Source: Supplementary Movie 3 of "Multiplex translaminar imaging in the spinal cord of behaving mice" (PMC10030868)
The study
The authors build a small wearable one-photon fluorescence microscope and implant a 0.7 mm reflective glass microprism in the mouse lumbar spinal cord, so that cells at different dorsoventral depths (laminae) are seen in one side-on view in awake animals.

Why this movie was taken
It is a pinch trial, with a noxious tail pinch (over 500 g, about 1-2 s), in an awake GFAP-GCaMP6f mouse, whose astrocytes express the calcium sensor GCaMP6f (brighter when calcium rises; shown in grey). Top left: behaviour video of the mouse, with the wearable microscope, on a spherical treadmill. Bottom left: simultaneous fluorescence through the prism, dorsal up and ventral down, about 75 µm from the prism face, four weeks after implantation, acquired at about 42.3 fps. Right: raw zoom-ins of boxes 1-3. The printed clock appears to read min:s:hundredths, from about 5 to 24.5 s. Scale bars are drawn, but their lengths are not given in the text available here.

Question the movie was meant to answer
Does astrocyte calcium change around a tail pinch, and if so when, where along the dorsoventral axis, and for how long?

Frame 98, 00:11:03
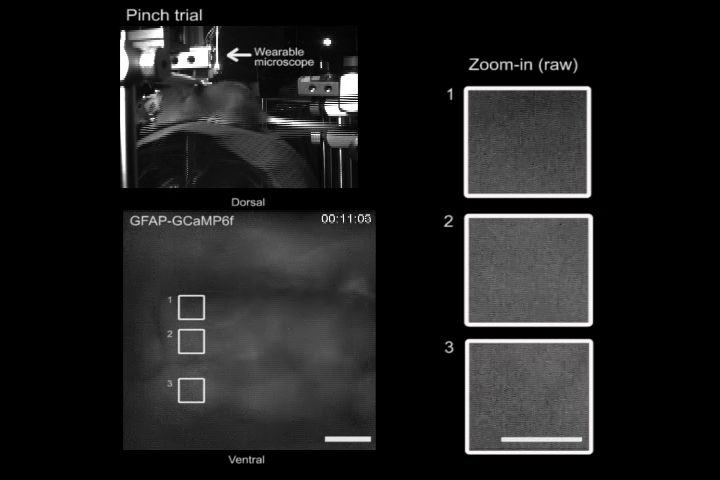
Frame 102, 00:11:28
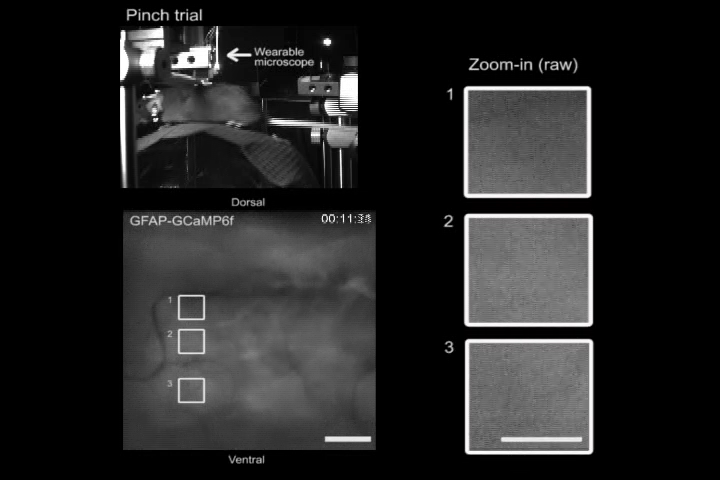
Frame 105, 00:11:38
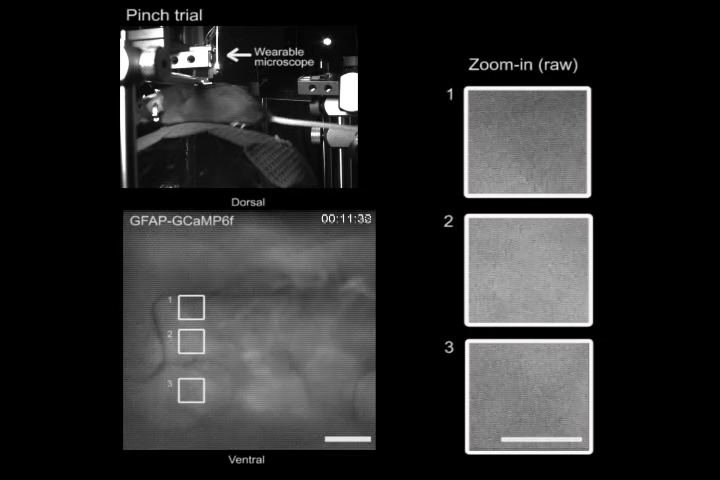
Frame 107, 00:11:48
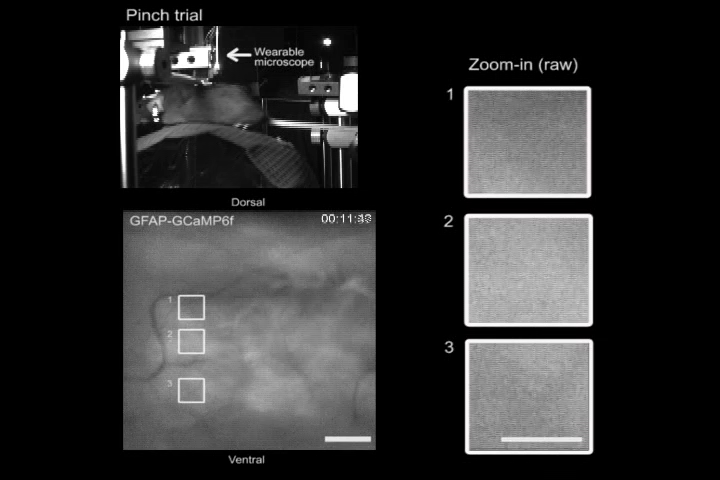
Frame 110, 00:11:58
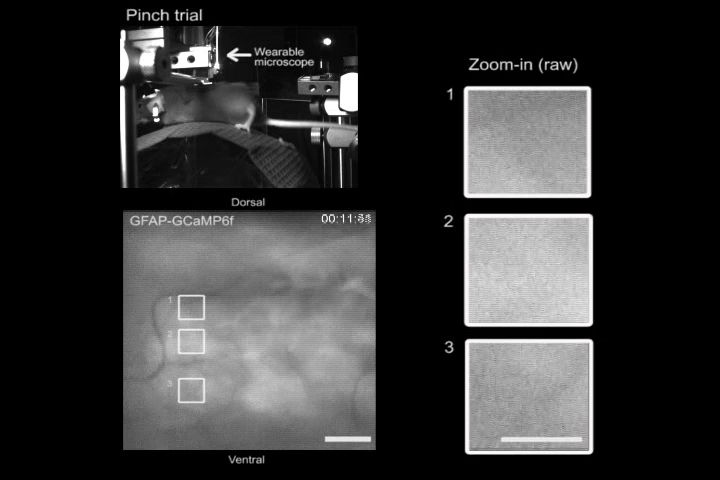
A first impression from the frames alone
The astrocyte calcium response runs from deep to dorsal at rise, crest and early decay. Seen: from about 10.9 s boxes 2 and 3 and the tissue at box 3's depth gain first, while box 1 and the most dorsal tissue lag. Crests follow at about 12.2 s (box 3), 12.3 s (box 2), 12.5 s (box 1) and 12.6 s (dorsal tissue), and early decay keeps that order. The background sets no expectation of depth order, and a purely superficial nociceptive drive would suggest the opposite. Inference: deeper astrocytes may receive motor-circuit drive or descending transmitter slightly earlier, or have a lower threshold. The whole offset is only about 0.3 s, probably too fast for most cell-to-cell waves. One-photon scatter and the motion blur at onset limit the claim, but the crest order comes when vessels are sharp.

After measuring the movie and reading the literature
Deep spinal astrocytes lead superficial ones after one pinch
In one tail-pinch trial in one mouse, the astrocyte calcium signal in deeper spinal tissue ran about a quarter of a second ahead of the superficial signal, but whether this repeats with other pinches, and why it happens, is untested.

This rests on one pinch in one mouse. Repeated pinches, a calcium-insensitive channel, a blood signal and receptor blockade are missing and cannot be supplied from these files.

A noxious tail pinch makes astrocytes across the imaged lumbar cord raise their calcium about a second later. In this trial (1 of 1) the rise and crest run from deep to superficial. Box 3 crests first, then box 2, then box 1 (12.08, 12.20, 12.38 s), and three thirds of the view agree. Against deep tissue, superficial grey matter lags 0.23 s and tissue above the vessel 0.31 s; random-noise surrogates never exceeded 0.05 s. Display curve does not matter and sharp frames keep the lag.

The first reader's picture needs trimming. The lag builds across mid-depth and then levels off. On the rise, tissue above the vessel is no later than superficial grey matter. Early decay does not keep a clean order: box 2 falls to 90% before box 3, and lags below box 1 are near zero. The earliest zoom-panel jump is movement blur.

Fixed optics or indicator kinetics are unlikely. In Movie 4, the same animal by the paper's account and matching in vessels, 3 of 3 large run transients lack a consistent deep lead: -0.08, +0.08 and, on the third rise, -0.23 s. The pinch resampled to that movie's frame interval still shows its lag. Tac1 neurons after pinch show none in 1 of 1 trial.

Evidence also runs against a pinch-specific rule. Five weak events without a pinch lean deep-first to varying degrees (+0.04 to +0.67 s), and the third run's whole-event window gives dorsal tissue +0.19 s. These are small or multi-peaked and movement-prone, but they mean that event type is not established as the controlling factor.

The cause is untested. Movement begins near the deep rise, and the paper places run responses deep and pinch responses superficial, so an early struggle-related deep component is my leading inference. Flat treadmill speed and runs that are not deep-first speak against it. Staggered descending transmitter fits as well. Blood, focus or movement effects keep about 0.2.

The paper does not discuss this timing in the passages read, but enlarged Fig. 4e shows the tilt; Fig. 4j's first run does not. The nearest earlier work viewed the cord from above and had no depth axis. What is left as new is a measured depth order in one trial, testable in the authors' other pinch recordings.

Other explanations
1. Staggered descending transmitter or laminar sensitivity, about 0.3. For: noxious-evoked superficial astrocyte responses need locus coeruleus noradrenaline and alpha1A receptors (PMC8108464); a threshold difference could fit the deep-first weak events. Against: no depth timing in the passages read; weak events are only 5-38 grey levels, and large runs are not deep-first. Untested.

2. Blood-volume absorption, focus drift or movement distorting superficial traces, about 0.2. For: one-photon, no reference channel, blur at onset, long dorsal tail (+0.15 of peak). Against: the superficial-grey deficit at mid-rise is 0.24 of peak and vanishes by the crest; x-y shifts are sub-pixel. Axial focus was not measured. Runs also involve movement without this lag, but not identical movement.

3. Scatter mixing: expected in one-photon data. It blurs depth differences, so true lags may be larger; it cannot create a lag from one waveform.

4. Display curve, saturation or compression, below 0.05 (gamma and crest tests; levels).

5. Cell-to-cell wave, below 0.05: 0.23 s over roughly 130-160 micrometres is about 0.6 mm/s, far faster than usual glial waves (established knowledge).

6. Fixed laminar or indicator kinetics, below 0.1: 3 of 3 large run transients lack the order; slices show similar L1-L3 somatic calcium.

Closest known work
Nearest: PMC4853475 (opened at passages). Same laboratory, dorsal view: strong tail pinch evokes large coordinated astrocyte events at about 3.75 s, tied to pinch rather than running, supraspinal trigger suggested. Same event type. It has no depth axis, so the deep-to-superficial order is what is left as new, apart from the uncommented tilt in the source paper's own Fig. 4e.
PMC10030868 (source, opened at passages and figures): same trial; response depth reported, timing by depth not discussed.
PMC8108464 (opened at passages): formalin-evoked superficial astrocyte calcium needs descending noradrenaline and alpha1A receptors. Mechanism only; no depth timing found.
PMC12971058 (opened at passages): locus coeruleus to Hes5+ superficial astrocytes; says superficial against deeper roles need study. No onset order found.
PMC8252791 (opened at passages): L1-L3 slice astrocytes differ in coupling but have similar somatic calcium signalling; no in vivo timing.
PMC3468146, PMC7057799: search openings only, not read.
Seven searches found no report of the order; the search covers only open titles and abstracts.

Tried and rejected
Noise, gamma, column and frame-interval tests did not remove the lag. The zoom-panel jump at frames 92-93 was rejected as evidence. Fixed optical or kinetic cause was rejected by Movie 4. Two-component NMF gave an early deep (11.8 s) and a late dorsal-weighted (12.6 s) component, but one SVD component holds 99% of variance and NMF would split any lag so: not used as proof. Weak events were not counted as repeats: they are small, and values change with band and window (Movie 4 at 10 s: superficial bands 0.36-0.66 s in a check, +0.24 to +0.36; a check output was cut off). Event type as the controlling factor was downgraded because non-pinch weak events lean deep-first.

